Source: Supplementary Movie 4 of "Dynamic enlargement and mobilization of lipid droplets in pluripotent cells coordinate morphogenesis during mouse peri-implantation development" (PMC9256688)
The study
The authors ask what stored fat, held in lipid droplets, does in pluripotent cells around the time of implantation. They use mouse embryos and spheroids grown from single embryonic stem cells in Matrigel without LIF, a 3D model of the early epiblast, and compare wild-type cells with cells lacking CIDEA, a lipid droplet surface protein.

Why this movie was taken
It is one of two wild-type examples, filmed for comparison with a CIDEA knockout spheroid. It shows one live wild-type spheroid from about 24 h after differentiation was induced. Red is LifeAct-RFP, which labels F-actin; the paper uses concentrated F-actin to mark apical domains. Green is BODIPY 493/503, a neutral lipid dye given as a 10 min pulse and then washed out, which labels lipid droplets. Single panel; each frame is a maximum projection of a confocal z-stack (1 µm steps), with stacks taken every 10 min. 27 frames; no clock or scale bar is printed.

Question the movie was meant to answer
What happens over time to the number, size and position of lipid droplets in a wild-type spheroid?

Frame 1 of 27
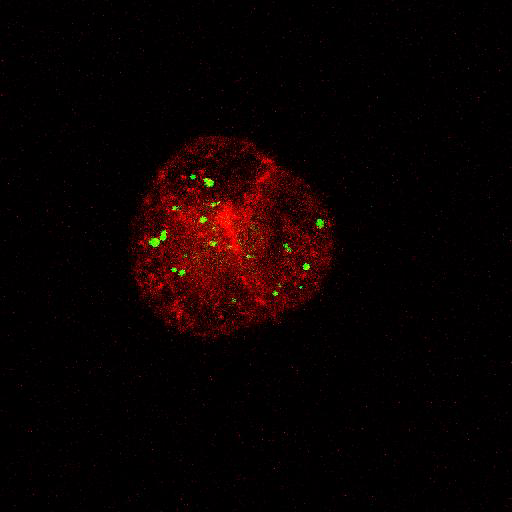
This spheroid is a small cluster of wild-type cells leaving naive pluripotency, as the epiblast does around implantation. In such Matrigel cultures, contact with the matrix normally polarises the cells: their basal sides face outward, their apical sides meet in the middle, and a lumen later opens there. Each cell stores neutral lipid, mainly triacylglycerol and sterol ester, in droplets bounded by a phospholipid monolayer and surface proteins. In other cells, CIDEA gathers at contacts between droplets and lets lipid pass from the smaller to the larger, so fewer, bigger droplets result. The movie tests whether wild-type droplets merge, shrink or relocate as the cells organise.

The cells already seem to share an apical focus, because LifeAct is strongest in a short central streak, with a weaker arm following a cell boundary out to a notch in the surface. No lumen is evident. About twenty BODIPY-labelled droplets are spread through the cells, uneven in size: several large ones lie toward the periphery, while smaller, fainter ones lie nearer the central actin. Some sit in pairs, including two large ones that appear to touch. They could be exchanging lipid, but a maximum projection can also overlay droplets at different depths, so only later frames can tell.

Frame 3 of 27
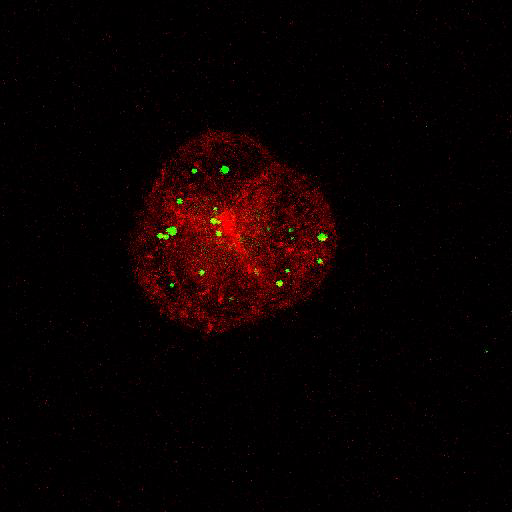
The cells keep moving their droplets around over these 20 min, without a clear change in how much lipid they store. The two large touching droplets did not simply fuse: they overlap after 10 min, then reappear as one large droplet beside two small ones, with the large one now on the side nearer the centre. The elongated partner was probably already two droplets, so this looks like a cluster turning over rather than lipid transfer. Other neighbours separate, including the pair in the uppermost cell. Such shifts are probably motor-driven along microtubules, as in other cells, plus some cell movement; 10 min sampling hides the paths.

The total stays near twenty. Two or three small droplets now sit right against the apical actin, but similar ones were close by at the start, so this is not yet directed gathering. LifeAct looks more compact in the central streak and weaker at the surface notch, perhaps because the shared apical domain is consolidating. No lumen is evident.

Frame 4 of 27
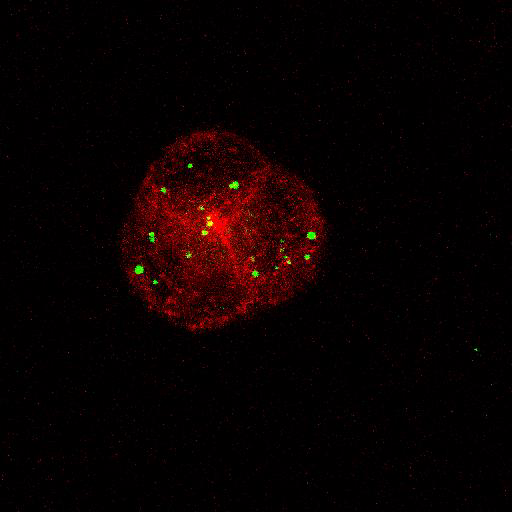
Over these 10 min the wild-type cells redistribute their droplets without obvious net merging, and the total stays near twenty. The large droplet that sat beside two small ones has apparently left them and moved outward toward the basal side, about a fifth of the spheroid's width, assuming it is the same one. It stays large while its partners remain paired, so the contact led to neither fusion nor visible lipid transfer. The large droplet in the uppermost cell goes the other way, inward toward the boundary with its neighbour, and now looks lobed, so a second droplet may be touching or overlying it.

Droplets therefore travel both toward and away from the centre, which suggests active transport, though cell movement may contribute. The few small droplets beside the apical actin stay there, with one slightly closer to its brightest part: a persistent subset, not yet a general gathering. In the cell opposite, several faint small droplets are now easier to distinguish, perhaps through movement in depth. The LifeAct focus persists, without an evident lumen.

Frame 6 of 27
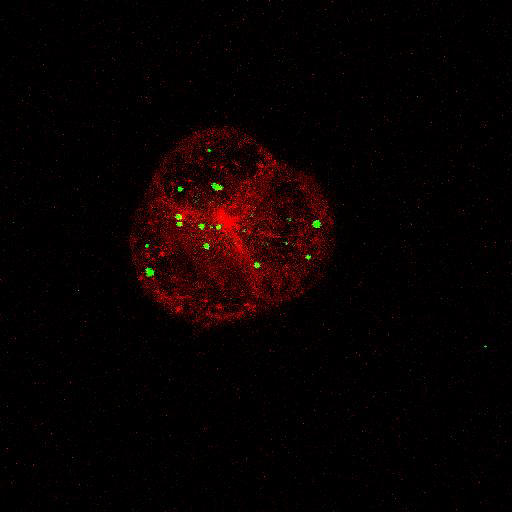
The wild-type cells carry some droplets inward while their largest ones stay at the basal periphery. The paired droplets in the cell on the side opposite the faint cluster approach the apical actin over both 10 min intervals, ending about a third closer as two separate droplets. The large basal droplet of the same side does not follow, so this is better explained by transport of individual droplets, probably motor-driven, than by drift of the whole spheroid. The lobed droplet of the uppermost cell also shifts nearer the focus, and its long axis turns over successive frames, as expected if two attached droplets tumble together. Prolonged contact would allow CIDEA-mediated transfer, but neither partner clearly shrinks.

Visible droplets fall slightly, to about sixteen to eighteen, because fewer of the faint small ones can be seen. They may have merged, been consumed or become too dim; no neighbour clearly grew at their expense. Several small droplets remain beside the LifeAct focus, so apical enrichment is suggested but still weak. The focus persists along the cell boundaries, with no evident lumen.

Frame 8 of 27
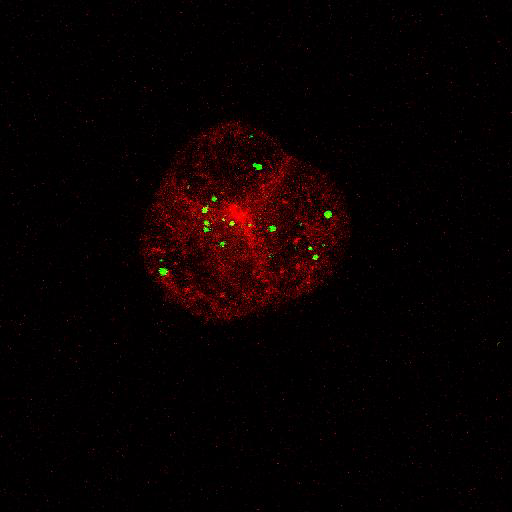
The wild-type cells now bring several medium droplets toward their shared apical side, which strengthens the case for apical gathering. The close pair first makes no progress for 10 min, then ends about a quarter nearer the LifeAct focus, still apparently as two droplets; such a pause and run fits intermittent motor-driven transport. The medium droplet of the uppermost cell appears to come inward by about half, and the one along the lower cell boundary by about a third, the latter almost entirely in the first 10 min. The spheroid also drifts, but these shifts hold relative to the focus.

The gathering is selective. The two largest basal droplets stay put, and the lobed droplet reverses its earlier approach, moving outward and then toward the surface notch. It stays lobed, so contact has still not visibly produced one round droplet. Closer packing near the apex would give CIDEA more chances to join droplets, but I see no clear merger. The count holds at about sixteen to eighteen, so no further loss is evident. No lumen is evident.

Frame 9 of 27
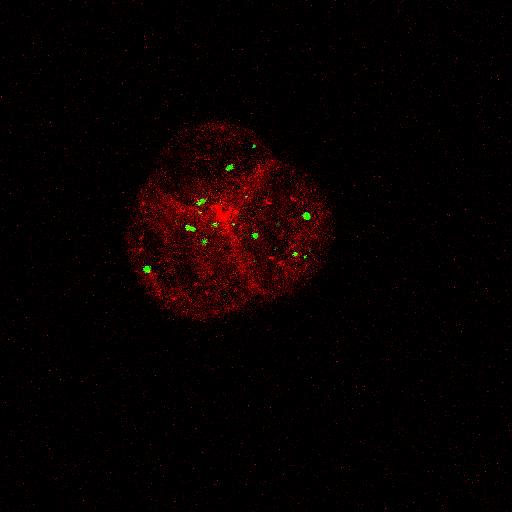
The wild-type cells now have more of their apical-side droplets in apparent contact, the step that would precede CIDEA-mediated lipid transfer. The close pair packs into one two-lobed body and turns about a quarter turn. Beside it, two separate medium droplets give way to an elongated one with a faint speck nearby, probably because one moved against the other. Neither body has rounded up, so this looks like docking, or overlap in depth, rather than completed fusion.

Inward travel has paused: once the spheroid's drift is discounted, these droplets lie about as far from the LifeAct focus as before. The lobed droplet of the uppermost cell moves sideways, away from the notch, so its outward run was not sustained. The two largest droplets stay basal. About fourteen separate bodies are visible, a drop that contact and lost faint droplets could explain without lipid consumption. LifeAct now marks three arms meeting at the focus more clearly, consistent with cells sharing an apical junction; no lumen is evident.

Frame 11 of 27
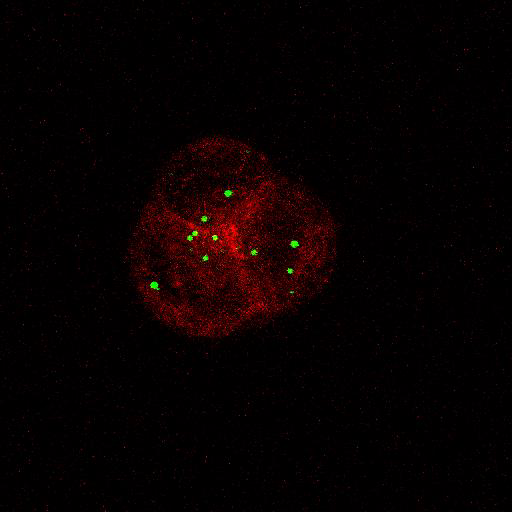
The wild-type cells may now be completing a droplet merger. The lobed droplet of the uppermost cell, still two-lobed after 10 min, becomes one round droplet of about the same projected area and sits slightly nearer the LifeAct focus. That fits CIDEA-assisted lipid transfer ending in one droplet, though a partner hidden in depth would look the same.

The other contacts do not settle into mergers. The elongated body near the apex first shows a distinct small neighbour, then appears as a single round droplet that is not visibly larger, so its partner may have moved away or been masked. The two-lobed pair opens into two droplets, so that contact did not lead to fusion.

One of the two large basal droplets finally leaves the periphery, moving about a quarter closer to the focus in the last 10 min; the other stays. Its medium neighbour in the same cell shifts inward too, so a change in the shape or tilt of that cell may carry both, rather than transport of one droplet alone. About eleven bright droplets remain, plus a few faint ones, but LifeAct is also dimmer and more diffuse, so part of this drop may reflect detection. No lumen is evident.

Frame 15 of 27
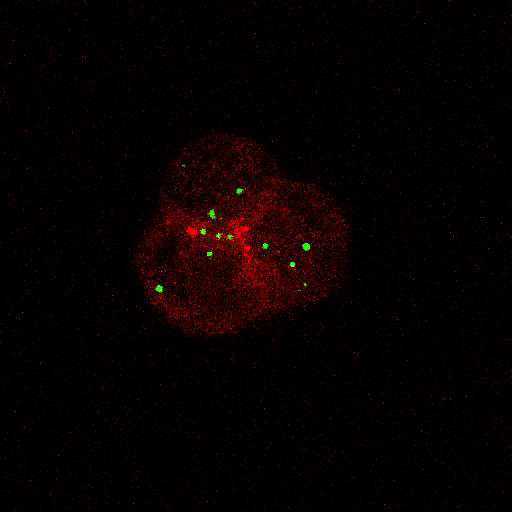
The wild-type cells hold a row of small droplets beside their apical actin while reorganising that actin. The three droplets remain separate rather than coalescing. A second bright F-actin focus builds up farther along the same cell boundary over the last 20 min, so the row now lies between two actin concentrations. The shared apical domain may be extending along this contact, although a local actin cluster would look similar. The uppermost cell also begins to bulge more separately, with a deeper cleft beside it, which could reflect a change in cortical tension or adhesion, or rotation of the spheroid. No lumen is evident.

The uppermost cell's supposed merger now looks doubtful: its round droplet regains a neighbour, becomes clearly two-lobed, then appears as one smaller droplet. Separation or masking in depth explains this better than completed fusion. Another apical droplet becomes elongated, probably by docking.

The two largest droplets keep roughly their distance from the original focus, so the one that came inward stays inward. A medium one swings away and back, with no clear net approach. About a dozen droplets remain, so neither net lipid consumption nor sustained coalescence is clear.

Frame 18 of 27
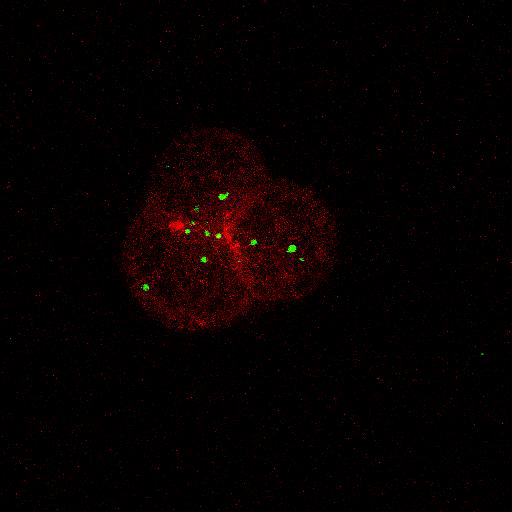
The cell opposite the apical droplet row now gives the clearest docking event so far. Its large basal-side droplet and a medium neighbour start clearly apart, close the gap over 20 min, touch, and then appear as one slightly lobed body. This steady approach and contact fits docking better than chance overlap. Docking is the step at which CIDEA transfers lipid in other cells (PMC4755750), but no transfer is seen: the body has not rounded up, and its projected area is less than the two droplets had separately, so the partner may be partly hidden in depth. A smaller droplet follows, ending much closer to it. The contact happens away from the apical actin, so apical crowding is not required for it.

Near the apex, the elongated body opens into two small droplets that then fade, so that docking did not last; their dimming could mean movement in depth, dye loss or lipid use. The row of three stays separate between the two LifeAct foci. From the original focus, F-actin now runs in a more continuous band along the cell boundary, probably an extending apical junction, without an evident lumen. The cleft beside the uppermost cell deepens further as the cells bulge more separately.

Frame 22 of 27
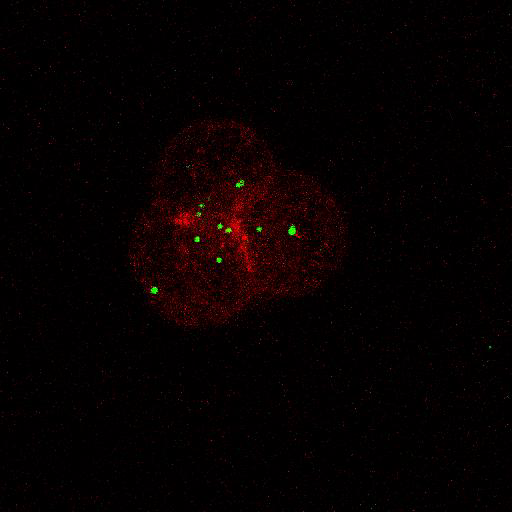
The joined body in the cell opposite the row behaves as a stable attached pair rather than a finished fusion. It stays together for 40 min, but two lobes are plain in the first 20 min and its long axis turns from frame to frame, as two tethered droplets would tumble. It ends more compact and pear-shaped, slightly nearer the apical actin. Slow CIDEA-assisted lipid transfer could still be under way, since the smaller lobe is now hard to see, but a turn in depth would hide it too. The small follower did not clearly join, since a similar faint speck reappears nearer the periphery.

The apical row loosens. Its droplet beside the second LifeAct focus first overlaps that actin, then moves away into the cell, while the other two stay close but separate beside the original focus. Apical residence is therefore reversible. The uppermost cell's pair is again two-lobed, and the large droplet at the opposite periphery stays basal.

The two faint droplets brighten and dim again, so their earlier fading probably reflected depth rather than lipid use. About eleven droplets remain. LifeAct marks the lower cell boundary more sharply, probably as junctional actin strengthens; no lumen is evident.

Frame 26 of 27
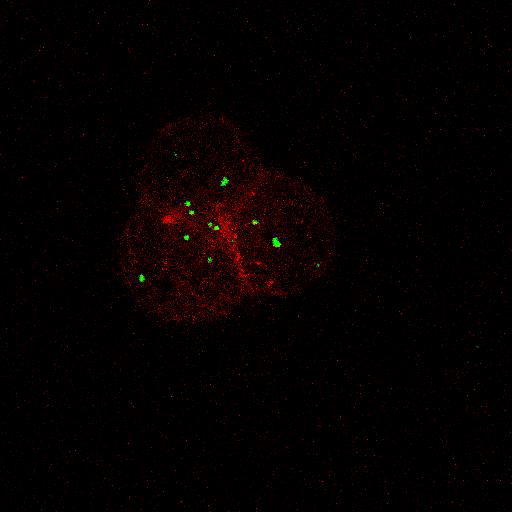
The wild-type cells hold their lipid store and its layout nearly steady for 40 min, with ten clear droplets and a few faint ones. The attached pair in the cell opposite the apical row stays together, now about 80 min after joining. It shifts toward the lower boundary at roughly constant distance from the original focus, and its long axis keeps turning. It is still lobed, so slow CIDEA-assisted transfer remains possible, but nothing here shows it.

Beside the original LifeAct focus, two droplets stay close but separate, so proximity alone does not make them coalesce quickly. The faint pair near the second focus brightens again, further evidence that dimming reflected depth rather than lipid use. The large peripheral droplet stays basal.

LifeAct extends farther along the lower boundary toward the surface, probably as junctional actin lengthens; no lumen is evident. Clear droplets have fallen from about twenty, through some mixture of merging, lipid use and lost detection. Those that remain lie on average about a fifth closer to the original focus than at the start, although this approach was mostly complete by about 110 min.

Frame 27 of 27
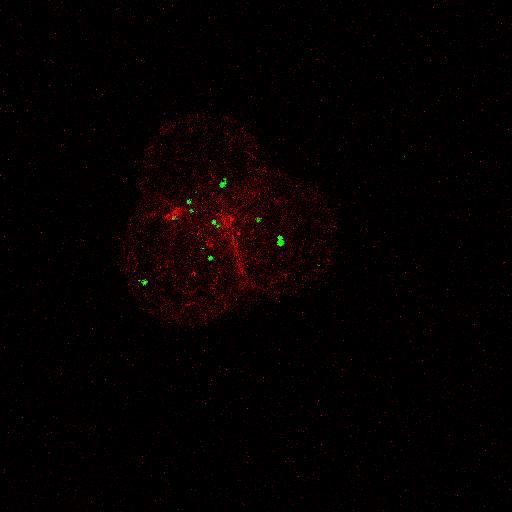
The joined body in the cell opposite the apical row is an attached pair, not a completed fusion: ninety minutes after joining, it resolves into a small lobe on a larger one. Unequal partners in prolonged contact are what slow CIDEA-assisted transfer would need, but no steady shrinkage of the smaller one has been shown. The uppermost cell's pair also stays lobed.

A faint droplet now overlaps the second LifeAct focus, while the one that lay farther into that cell is gone. It may have moved back to the actin, or the two may differ in depth. LifeAct at this focus stretches toward the original one, probably as apical or junctional actin remodels. The two droplets beside the original focus remain separate, and no lumen is evident.

About ten droplets remain, down from about twenty, so the wild-type cells keep a lipid store throughout. Over the movie their bright droplets come to lie about a fifth closer to the apical actin on average, and one of the two large basal droplets ends about 40% closer, while the other stays basal. Sustained contacts outnumber any convincing fusion.

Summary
This wild-type spheroid is a few cells sharing a central apical focus of F-actin, each keeping neutral lipid in droplets that it moves about and brings into contact. At the start, about twenty BODIPY-labelled droplets of uneven size were scattered, the largest mostly basal. From about 30 to 70 min, several medium droplets moved toward the LifeAct focus, probably by microtubule transport, which this movie does not report. By 100 min about eleven bright droplets remained, and one large basal droplet had come inward, where it stayed; its neighbours in that cell shifted too, so cell shape change may have helped. By about 110 min the bright droplets lay on average about a fifth closer to the focus, and this held to the end. The large droplet met a medium neighbour by about 170 min, but at 260 min their joined body still had two lobes, as did the uppermost cell's pair. The count changed little, ending near ten. A second LifeAct focus, evident by 140 min, persisted along another cell boundary, and actin along the lower boundary sharpened. No lumen was evident, as expected this early: in similar cultures lumens open at about 36 to 48 h (PMC3991392). In other cells CIDEA moves lipid slowly between touching droplets (PMC4755750); here I saw contact, but no proven transfer.

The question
Largely answered for position, partly for number and size. Droplets are maintained and become enriched toward the apical side: mean distance of bright droplets from the focus falls by about a fifth, mostly between frames 4 and 12, although residence there is reversible and one large droplet stays basal. Detected number falls from about twenty (frame 1) to about eleven (frame 11), then stays nearly level to frame 27. Over the movie LifeAct and total droplet signal each fall about 60%, so bleaching or dye loss probably explains part of this; merging and lipid use cannot be separated from it. Size shows no clear increase: small faint droplets become fewer, and the largest body at the end is an attached pair (frames 18 and 27). In the CIDEA knockout movie, droplets detected by the same measure drop from about seventeen to two by 90 min while LifeAct holds steady, although some signal reappears later. That contrast supports a role for CIDEA in keeping droplets, but it is only one spheroid.

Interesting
First, unequal droplets stay attached for long periods without rounding into one; the pair formed around 170 min lasts 90 min, and the uppermost cell's body looks lobed on and off from 30 min to the end. Transfer may be slow, or they may be merely tethered. I am fairly sure they touch, unsure of transfer. Single-plane 3D imaging with photobleaching of one partner would test exchange, in wild-type and knockout cells.

Second, a second F-actin focus appears away from the first over about 20 min and persists. It could be another apical initiation site, a remnant of division or local junctional contraction. The focus is clear, its identity a guess. Staining for PAR6, podocalyxin, ZO-1 and midbody markers, with tracking of divisions, would distinguish these.

Third, the cells bulge more separately: the cleft beside the uppermost cell starts deepening at about 120 to 140 min and reaches roughly twice or more its early depth by 170 min. Adhesion or cortical tension may be changing, though light stress, rotation or mitotic rounding could contribute. I am fairly sure of the shape change, unsure of cause. Membrane, E-cadherin and myosin imaging at lower light dose would help.

